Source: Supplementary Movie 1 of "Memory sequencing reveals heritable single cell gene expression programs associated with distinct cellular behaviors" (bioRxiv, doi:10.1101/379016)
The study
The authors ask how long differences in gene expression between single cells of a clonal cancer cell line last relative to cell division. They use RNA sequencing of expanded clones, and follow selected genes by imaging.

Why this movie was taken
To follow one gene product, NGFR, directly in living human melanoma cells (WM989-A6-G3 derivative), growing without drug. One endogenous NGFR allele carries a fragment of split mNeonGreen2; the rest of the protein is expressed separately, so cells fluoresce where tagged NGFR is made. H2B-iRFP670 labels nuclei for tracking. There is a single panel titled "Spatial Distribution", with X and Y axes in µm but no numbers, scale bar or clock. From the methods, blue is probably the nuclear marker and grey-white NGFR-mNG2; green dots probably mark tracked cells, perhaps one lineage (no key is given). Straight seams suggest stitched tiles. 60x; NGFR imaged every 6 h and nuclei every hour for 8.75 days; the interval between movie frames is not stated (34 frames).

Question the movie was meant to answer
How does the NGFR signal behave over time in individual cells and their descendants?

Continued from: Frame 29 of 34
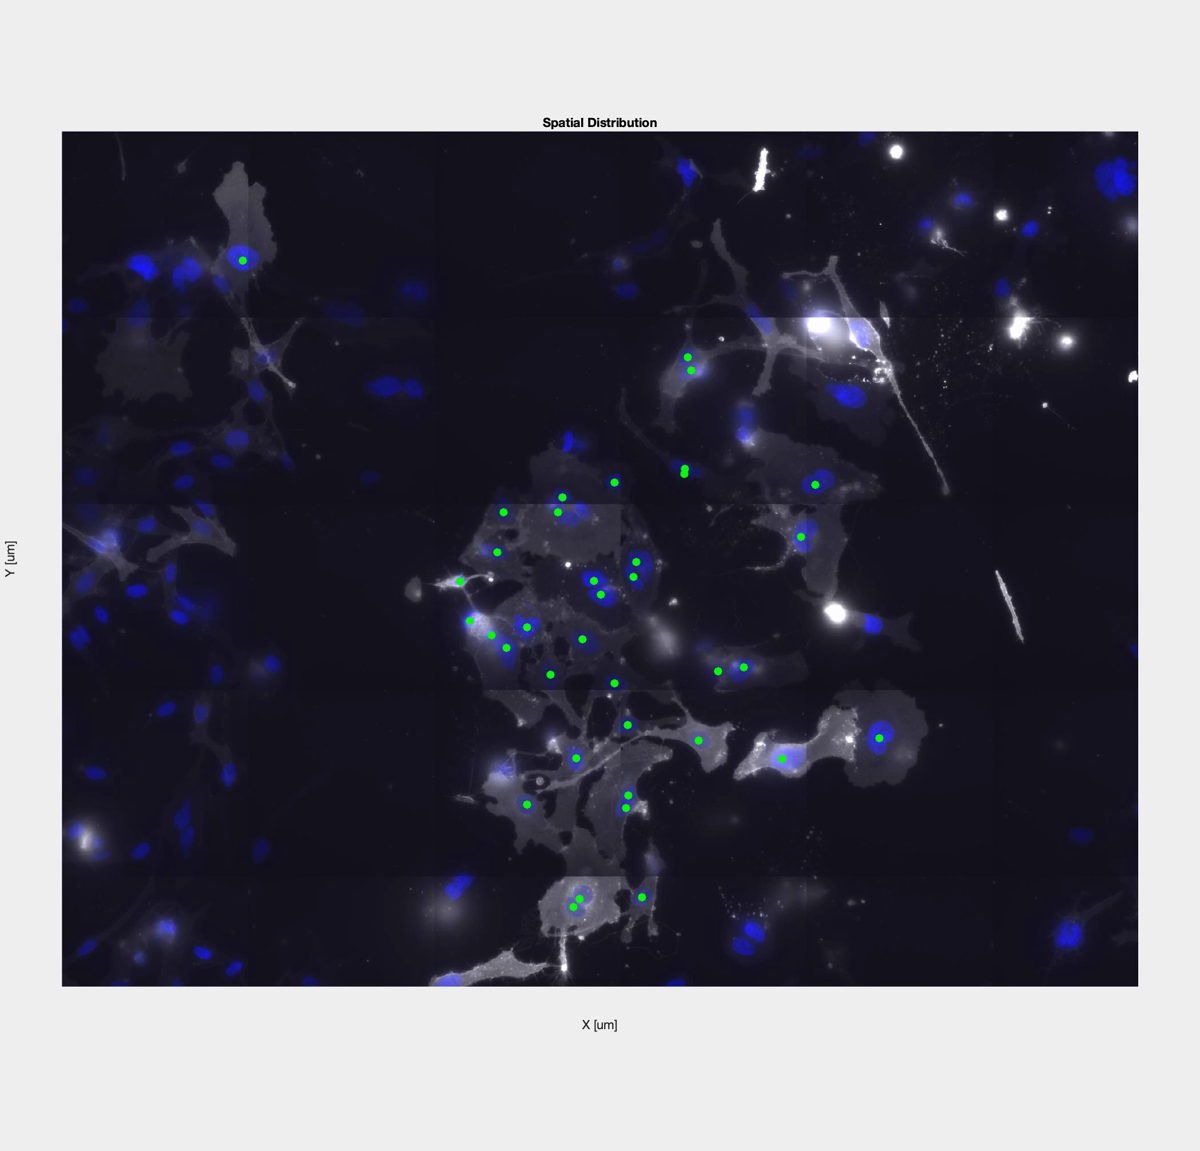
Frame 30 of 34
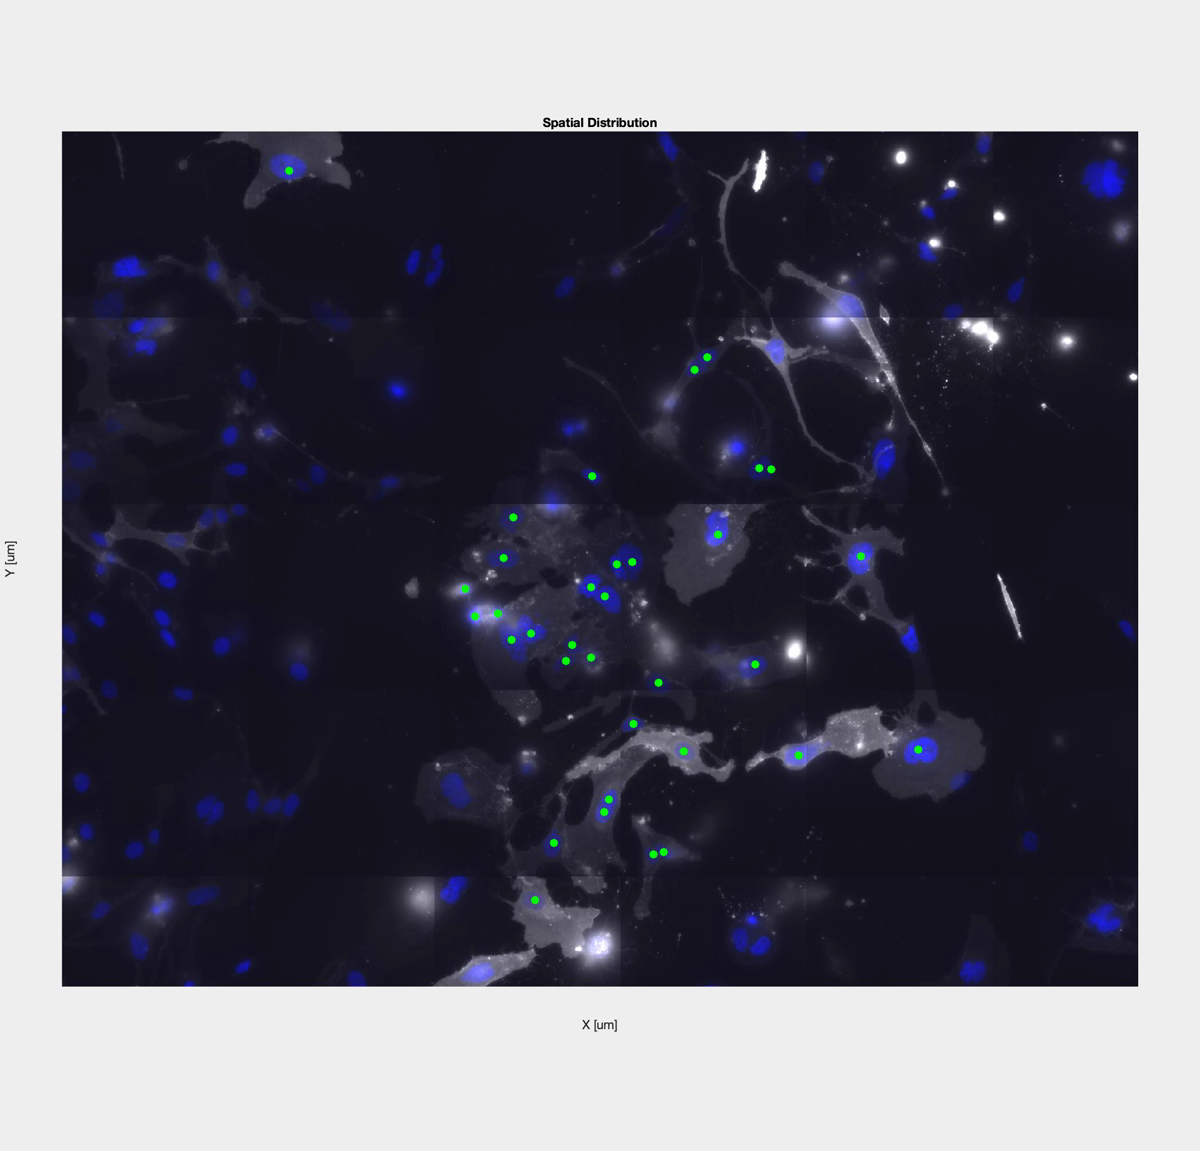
The tracked lineage is crawling and reshaping quickly, still without strong NGFR induction. Its outlying upper-left cell has reached the edge with a fan-shaped lamella, and two right-side cells have probably moved apart, one broad and dim, the other contracted into branched processes. Markers fell from thirty-seven to thirty-four, but unmarked nuclei lie in the upper group and beside the lower cells, so tracking gaps explain at least part of the drop.

The compact bottom cell, previously with two markers, gave way to a spread marked cell and an unmarked hazy ball with a nucleus. These may be daughters; rounding would concentrate the ball's receptor.

The bright lower-right cell and its flat neighbour moved together and kept their contrast, now over several frames, so contact is not evening out NGFR. The neighbour's lobed or paired nuclei leave incomplete division possible.

A loose saturated body drifted against another marked cell, and the upper-right sphere left only a blurred glow, both consistent with detached dead cells.

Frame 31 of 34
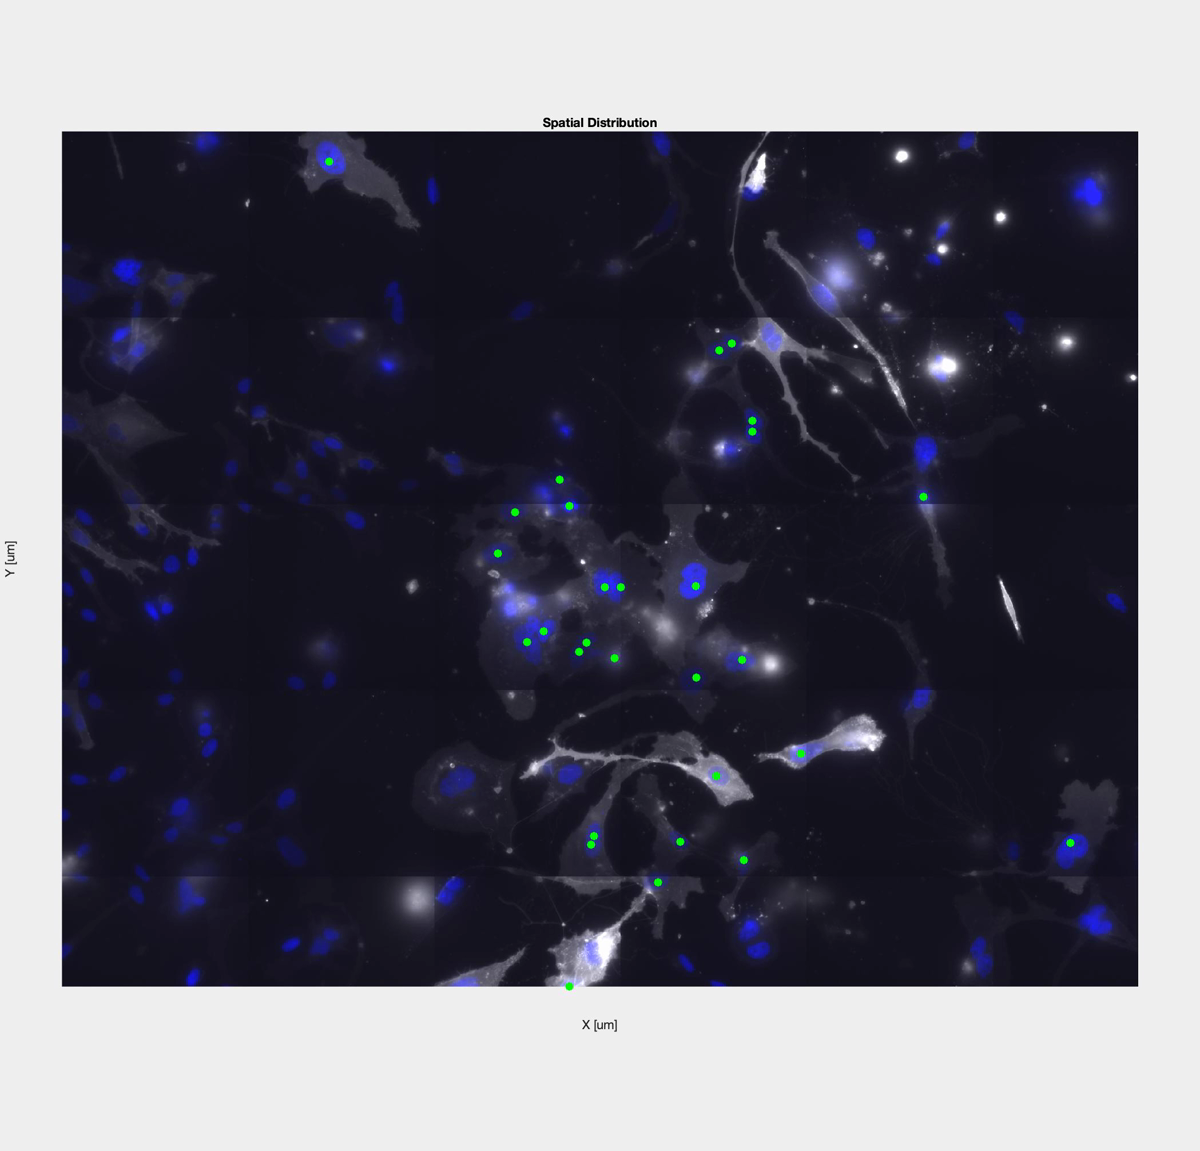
The tracked lineage is still crawling and reshaping, with low or moderate NGFR in most cells. The bright lower-right cell has contracted into a club-shaped body, while what is probably its flat neighbour crawled well away. The neighbour stays dim after separating, even with its lamella narrowed, so overlap or glare did not create their contrast. Its nucleus remains lobed or paired.

At the bottom, the hazy ball probably respread into a branched cell with one clear nucleus. It remains bright while extended, so rounding alone no longer explains its signal; it may hold more receptor, although tile shading and uncertain lineage identity limit this.

A close lower pair has probably separated into two dim cells, as daughters would. Markers fell from thirty-four to twenty-nine, but blurred nuclei persist in the left cluster where three disappeared, so tracking loss explains part of the drop. The elongated unmarked cell has shortened its lower process, concentrating membrane there.

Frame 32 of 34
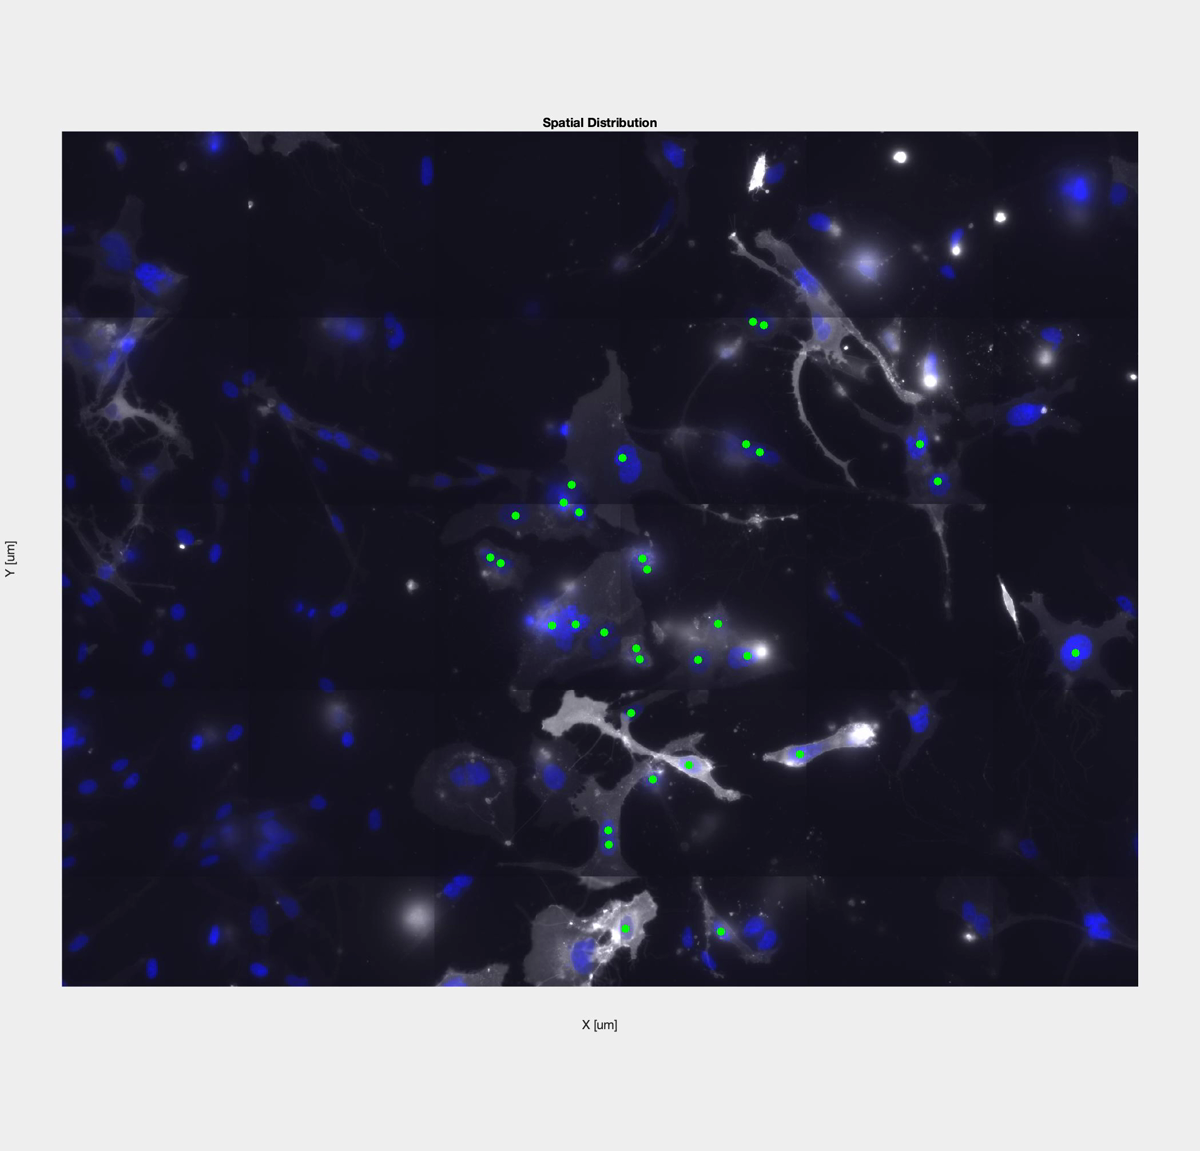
The tracked lineage keeps crawling and dividing without strong NGFR induction in most cells, but one lower cell now looks truly higher. Its leftward process has opened into a broad lamella that remains bright although the membrane is spread. The branched marked cell just below sits in a dimmer part of the tile, which exaggerates the contrast, but after allowing for that the lamella is still at least twice as bright. This probably reflects a larger receptor pool, not contraction alone.

At the bottom, the bright mass has resolved into two overlapping cells: an unmarked one with a flatter, moderate lamella and a marked one with intense ruffles. Last frame's brightness therefore may not have belonged to one cell; overlap or a recent division could explain it.

Markers rose from twenty-nine to thirty-two. A close left-group pair may be new daughters, but a previously unmarked right-side nucleus was also picked up. The outlying upper-left cell has almost left the field. The flat, dim cell has probably migrated upward and stays dim; its nucleus now looks single, weakening the incomplete-division reading if this is the same cell.

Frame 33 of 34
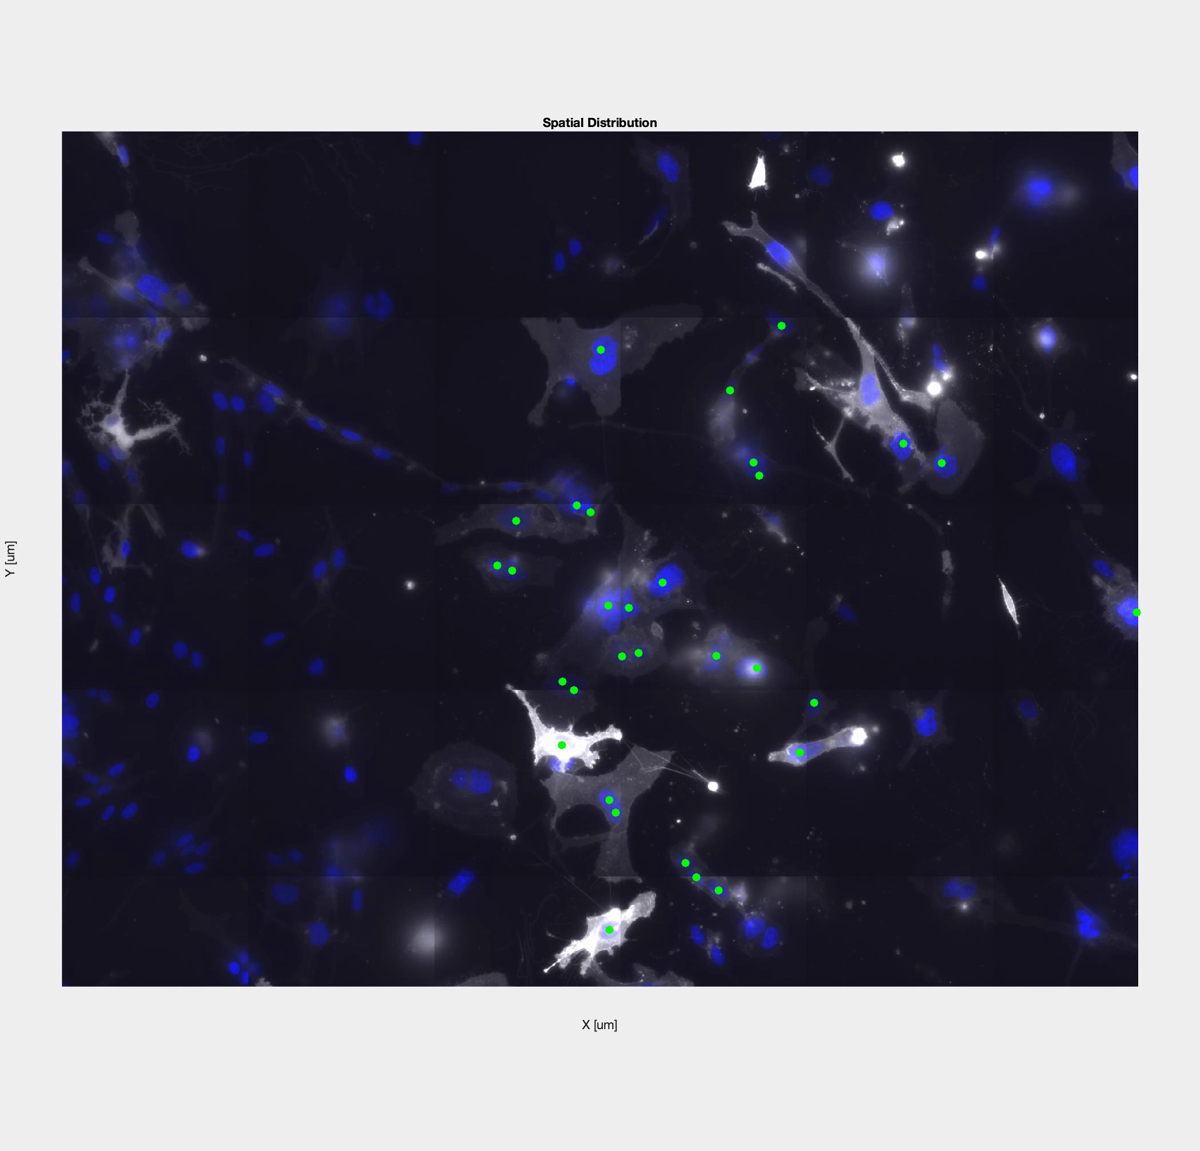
The tracked lineage's brighter lower cell has crawled forward into its leading lamella, leaving thin retraction fibres and a bright membrane bead near its old position. It contracted in the process and now saturates, so the jump need not mean new NGFR; but it was already bright when spread, and the marked pair below stays dimmer by more than tile shading explains. This supports a real difference within the lineage, though not yet a lasting state.

At the bottom, the marked ruffled cell remains intense after its moderate neighbour withdrew, so overlap was not the main source of its signal; contraction contributes.

The elongated unmarked cell and its NGFR-positive companion have drawn apart after lying across each other, each with one nucleus. They have been separate since the companion appeared from the left several frames ago, so this is more likely two overlapping cells parting than a new division. The companion's ragged lamella now covers a marked cell, hiding that cell's own level.

Markers went from thirty-two to thirty-one. An upper marked pair has probably separated, still dim, and the flat right-side cell has reached the field's edge.

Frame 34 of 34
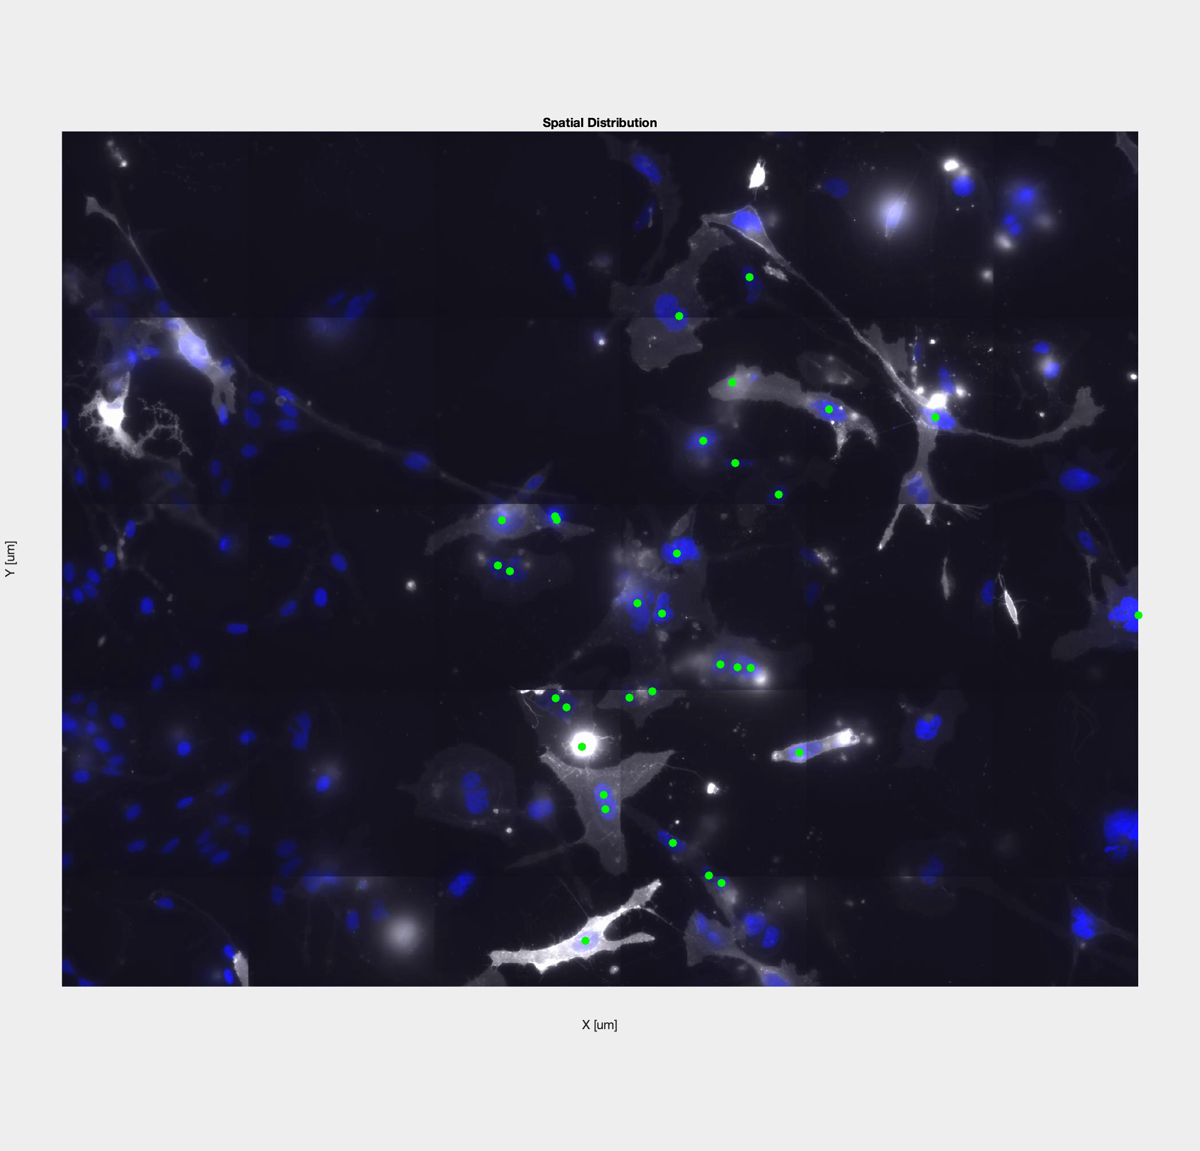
By the end, the tracked lineage spans a wide range of NGFR: most cells are dim to modest after about five rounds of division, but at least one descendant has become truly high. The bottom marked cell has stretched from a ruffled mass into a long, branched shape and stays intense across its spread membrane, so contraction was not the main source of its signal. The other bright marked cell pulled in its processes and became a saturated ball. Mitosis or death could explain this, and the movie ends before its fate shows. The pair below stays at most about half as bright as the spread bottom cell, allowing for tile shading, despite touching the ball.

The elongated unmarked cell and its companion have moved farther apart but remain in contact through a fine process, both moderately positive. The marked cell between them lies among bright debris, so its own level is unclear. At the upper left, an unmarked branched cell has contracted further within a web of membrane it left behind.

Overall, the founder's undetectable level did not persist: the lineage drifted up to a modest state, its lower branch settled higher than its upper one, and a few lower cells went higher still. Levels therefore resemble each other among relatives but are not fixed. Interrupted tracking and the fate of high cells limit how long the high state can be judged to last.

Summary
These melanoma cells make NGFR at very different levels, and each cell's membrane signal reflects synthesis minus turnover and dilution by division. Contraction also concentrates it, so mitotic cells briefly look high. If movie frames follow the 6 h NGFR schedule, the movie spans about 8 days. The tracked founder starts without clear NGFR (frame 1). Its lineage reaches two cells by frame 6 (about 30 h), eight by frame 14 (78 h), sixteen by frame 19 (108 h) and thirty-two markers by frame 26 (150 h). Later counts peak at thirty-eight, then fall as tracking becomes incomplete. The lineage does not stay at its starting level: average signal rises roughly tenfold, from almost nothing at frame 6 to a modest level by frame 22, while the typical unmarked cell hardly changes. From about frame 20 the lower branch is about one and a half times brighter than the upper. Meanwhile some unmarked cells go much higher. One multinucleate cell splits into two that share its receptor (frames 14 to 17), and a binucleate cell nearly triples in brightness while spreading (frames 14 to 23). Several high cells then collapse into bright bodies (frames 15 to 27), probably dying. By frame 34, at least one tracked descendant is intense while spread.

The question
The movie answers partly. A cell's NGFR level drifts over days, slowly enough for relatives to resemble each other. The founder's undetectable state gave way to modest expression within about four divisions, and the two branches then kept different levels for several frames across a division (frames 20 to 28), which fits memory of expression. A few lower-branch cells diverged further, most convincingly the bright, spread bottom cell in frame 34. High NGFR lasts many frames in some cells and was passed to both products of one splitting cell (frames 14 to 17), but most high cells were untracked, collapsed or left view. How long the high state lasts therefore stays open. The comparisons allow for each tile's roughly twofold fade from top to bottom; saturation, overlap and uncertain late branch identity leave them approximate.

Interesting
Sister cell cycles stay closely matched through about three rounds, then drift apart (frames 11 to 22). In neuroblastoma lineages, cycle lengths correlate out to second cousins, explained by inherited cell size and cycle speed [PMC7018508]. The same may hold here, perhaps with a different memory time from NGFR. I am fairly confident of the early synchrony; comparing cycle times of sisters and cousins from the hourly nuclear tracks would test it.

The largest NGFR-high cells carry two or more nuclei (frames 11 to 24), and several collapse. Oncogenic BRAF can cause cytokinesis failure and binucleate cells [PMC9287415]. Failed division might favour NGFR accumulation because undivided cells do not dilute receptor, or large cells may simply hold more; light damage could also contribute. My confidence is low because the cells are few and some multinucleate cells stay dim. Measuring NGFR against nuclear number and DNA content, with a cell-cycle reporter and reduced light dose, would help.

Collapsing cells leave NGFR-rich fragments on tracked neighbours, some of which later look dim (frames 17 to 22). Surface debris is likely, uptake possible. Coculturing tagged cells with untagged cells carrying a lysosomal marker would distinguish adhesion, engulfment and lasting receptor transfer.

